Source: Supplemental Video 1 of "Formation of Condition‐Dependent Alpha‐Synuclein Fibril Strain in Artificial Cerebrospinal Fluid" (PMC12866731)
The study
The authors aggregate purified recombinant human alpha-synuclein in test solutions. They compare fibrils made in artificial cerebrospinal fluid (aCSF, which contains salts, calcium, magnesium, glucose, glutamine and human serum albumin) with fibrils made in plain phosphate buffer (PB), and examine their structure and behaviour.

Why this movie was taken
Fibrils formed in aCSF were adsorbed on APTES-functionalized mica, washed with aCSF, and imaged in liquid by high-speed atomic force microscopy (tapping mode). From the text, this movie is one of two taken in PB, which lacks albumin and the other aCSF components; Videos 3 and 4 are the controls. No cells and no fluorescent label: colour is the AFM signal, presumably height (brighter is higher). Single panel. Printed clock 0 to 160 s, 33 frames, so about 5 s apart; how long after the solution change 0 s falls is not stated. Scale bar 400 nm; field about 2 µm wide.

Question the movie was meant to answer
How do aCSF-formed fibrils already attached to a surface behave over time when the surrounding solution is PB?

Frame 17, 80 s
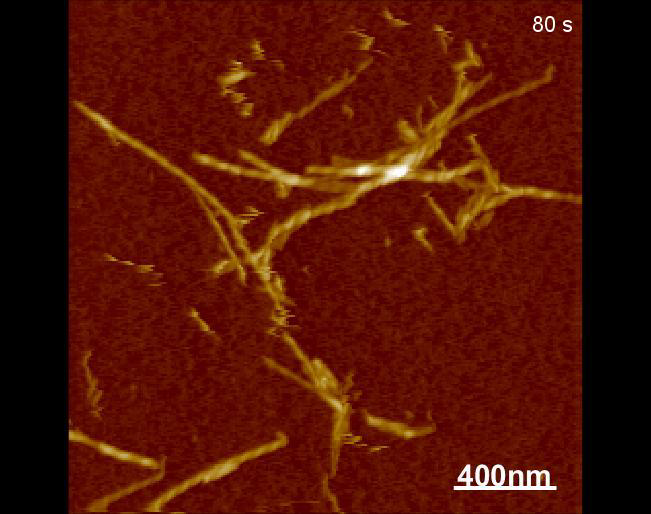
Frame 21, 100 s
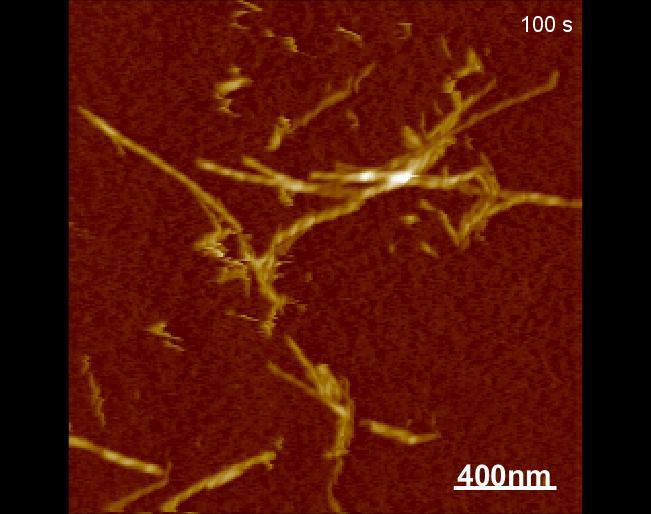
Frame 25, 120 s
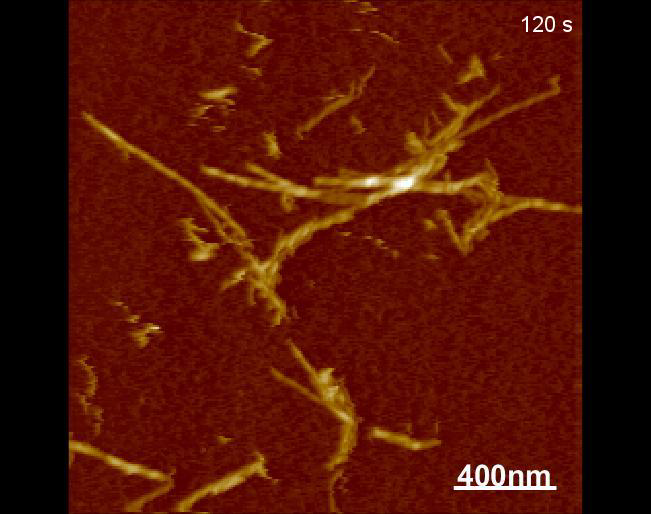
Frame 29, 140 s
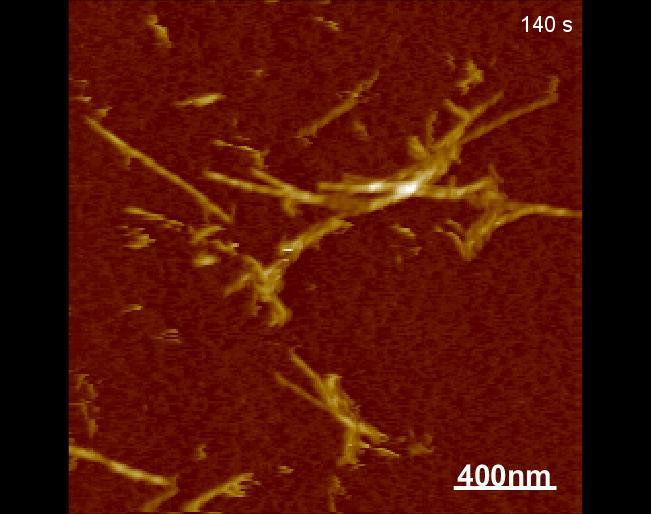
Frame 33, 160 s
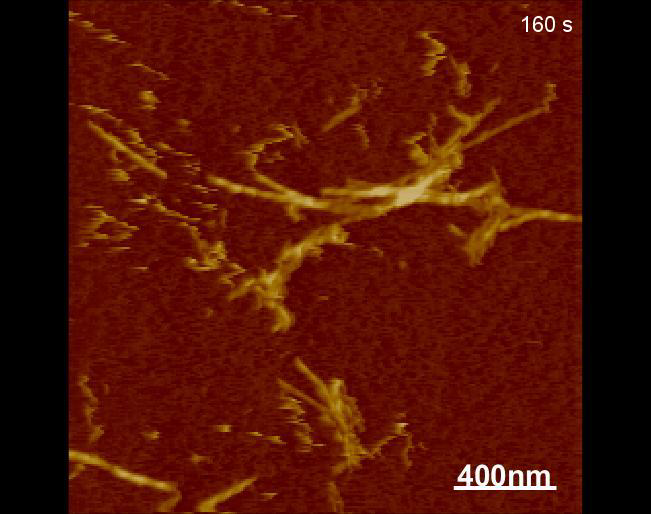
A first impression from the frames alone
A long straight backbone suddenly loses about half its length and becomes wavy strands instead of rods. Seen: the fibril keeps a straight backbone until 140 s although its lower end has already parted (125-130 s). Its straight part then shortens over two frames from the broken side, and wavering strands occupy the lost stretch. Elsewhere breakage often leaves short straight rods. Known: an intact cross-beta core is stiff, while a single protofilament is more flexible. Inference: this half may have unpaired into protofilaments from a free end, a different route from fracture at a joint. Alternatives are that the tip detached and dragged a weakly anchored half, or that movement between scan lines makes a rigid piece look wavy. The long quiet period before sudden loss suggests the parted end was a trigger.

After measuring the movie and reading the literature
Fibril loses half; waviness is probably motion
One surface-bound alpha-synuclein fibril abruptly lost almost half its straight length in plain buffer, and the wavy shapes seen afterwards are probably loose pieces moving while the microscope drew them line by line, although splitting into thinner strands is not excluded.

Three tests that would decide this could not be run: a faster scan of the event, calibrated height, and following the pieces until they rest. What follows concerns one fibril in one movie.

Alpha-synuclein fibrils grown in artificial cerebrospinal fluid were stuck to mica and filmed by high-speed AFM in phosphate buffer. The first reader saw a long fibril lose half its length and turn wavy, and suggested that its two protofilaments unpaired from a free end.

The loss is real. The straight part is about 680 nm at 125-140 s, 617 nm at 145 s, 400 nm at 150 s and about 365 nm afterwards, leaving a straight, stable stump. It was not a wholly quiet start: a side arm left between about 110 and 130 s and the lower end parted at 125-130 s. This order fits a trigger but does not show one.

The wavy shape is probably movement. AFM draws each picture line by line, about 20 ms per line. The one rod I followed is straight, then a zigzag, then straight again, so zigzags here need not mean flexible strands. In 6 of 8 wavy patches the line-to-line jump is 23-36 nm, similar to that rod moving (26-32) and above the rod at rest (12-18). All 8 patches are thinner vertically than still fibrils.

The match is incomplete. The control rod stayed thick and bright while moving; the wavy patches are thinner, and 4 of 8 are dimmer than the intact half, one much dimmer. Two of 8 jump more than the rod. Those results leave room for thinner filaments.

Slow unwinding before the event is unlikely. The lost half still carried its height repeat of about 61-63 nm at 140 s, near the roughly 70 nm pitch the paper reports, and between frames 10-14 and 28-29 its amplitude fell 24% in both halves. Measured from frames 1-5 the lost half fades more, though the early value of the other half may be affected by a bright neighbour (inference).

None of 3 other movies shows a similar event in sampled frames, but the controls have a different scale. The paper reports separation in this buffer and shows this movie only to 120 s, in cropped boxes. Abrupt loss of 85-375 nm is known with chaperones.

Seen: abrupt loss, retained repeat, one reversible zigzag. Untested: why the half was lost, whether the tip helped, and whether it split as it left. I put detachment or breakage with motion at about 65% and splitting during the event at about 20%.

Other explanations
(a) Protofilament splitting during or after the 145-150 s event, about 20%. For: 4 of 8 patches dimmer, all 8 thinner vertically; the fibrils are two-filament by cryo-EM and seeding in PB gives about 9 in 10 one-filament fibrils. Against: repeat intact to 140 s; 4 of 8 patches at intact signal; motion also explains the zigzag. The half-height test is weak: with cryo-EM widths of about 69 and 121 angstrom, a single filament could equal the low parts of an intact twist (inference).
(b) Slow unwinding beforehand, under 5%: the repeat is still visible at 140 s.
(c) Monomer-by-monomer shortening, about 5%: 217 nm goes in one 5 s step and similar-looking material remains; not excluded for part of the loss.
(d) Drift, display or splice artefact, under 3%: background stays 112-114 and drift is smooth.
(e) Tip force as a contributor to detachment: compatible with all the above and untested. The two control movies are stable but have a smaller field and coarser pixels, so they do not settle it.

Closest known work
Nearest: PMC9379549 (opened, passages). Alpha-synuclein fibrils on mica with Hsc70 chaperones lose segments of 85-375 nm (mean 176; 26 events, 17 fibres) in bursts over two to three frames of 1-2.5 min. Same: abrupt loss of a few hundred nm. Differs: chaperones and ATP, protein extracted, no scattered moving pieces. It cites Franco et al. 2021 for local, transient protofilament unwinding at ends; that paper (PMC8433526) could not be opened.
PMC12866731 (source, opened): general fragmentation in PB, same movie, event not discussed.
PMC11955550 (opened, passages): cites those bursts. PMC8657853 (opened, passages): A-beta fibrils treated with small compounds leave short narrow protofilaments, not real time. PMC9138312 and PMC13237733 (opened, passages): alpha-synuclein fragmentation by sonication.
Left as new: only the timing of one chaperone-free event late in this movie.

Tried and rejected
Global frame difference: 20.6-22.0 in Video 1 without a clear trend, dominated by drift and noise. Isolated-row fraction over whole movies: 0.012 to 0.060 in Video 1, 0.031 to 0.046 in Video 2, near 0.01 in Videos 3 and 4; native pixels differ (about 5 px against 2), so controls are not comparable. Line jumps for the intact fibril (48-93 nm) are larger than for the wavy patches; this was set aside because its slant and neighbouring fragments inflate them, so jump size rests on the one control rod. Repeat amplitude after the break is meaningless in the lost stretch. Both ends lie near low points of the repeat, but two ends are too few for a claim.

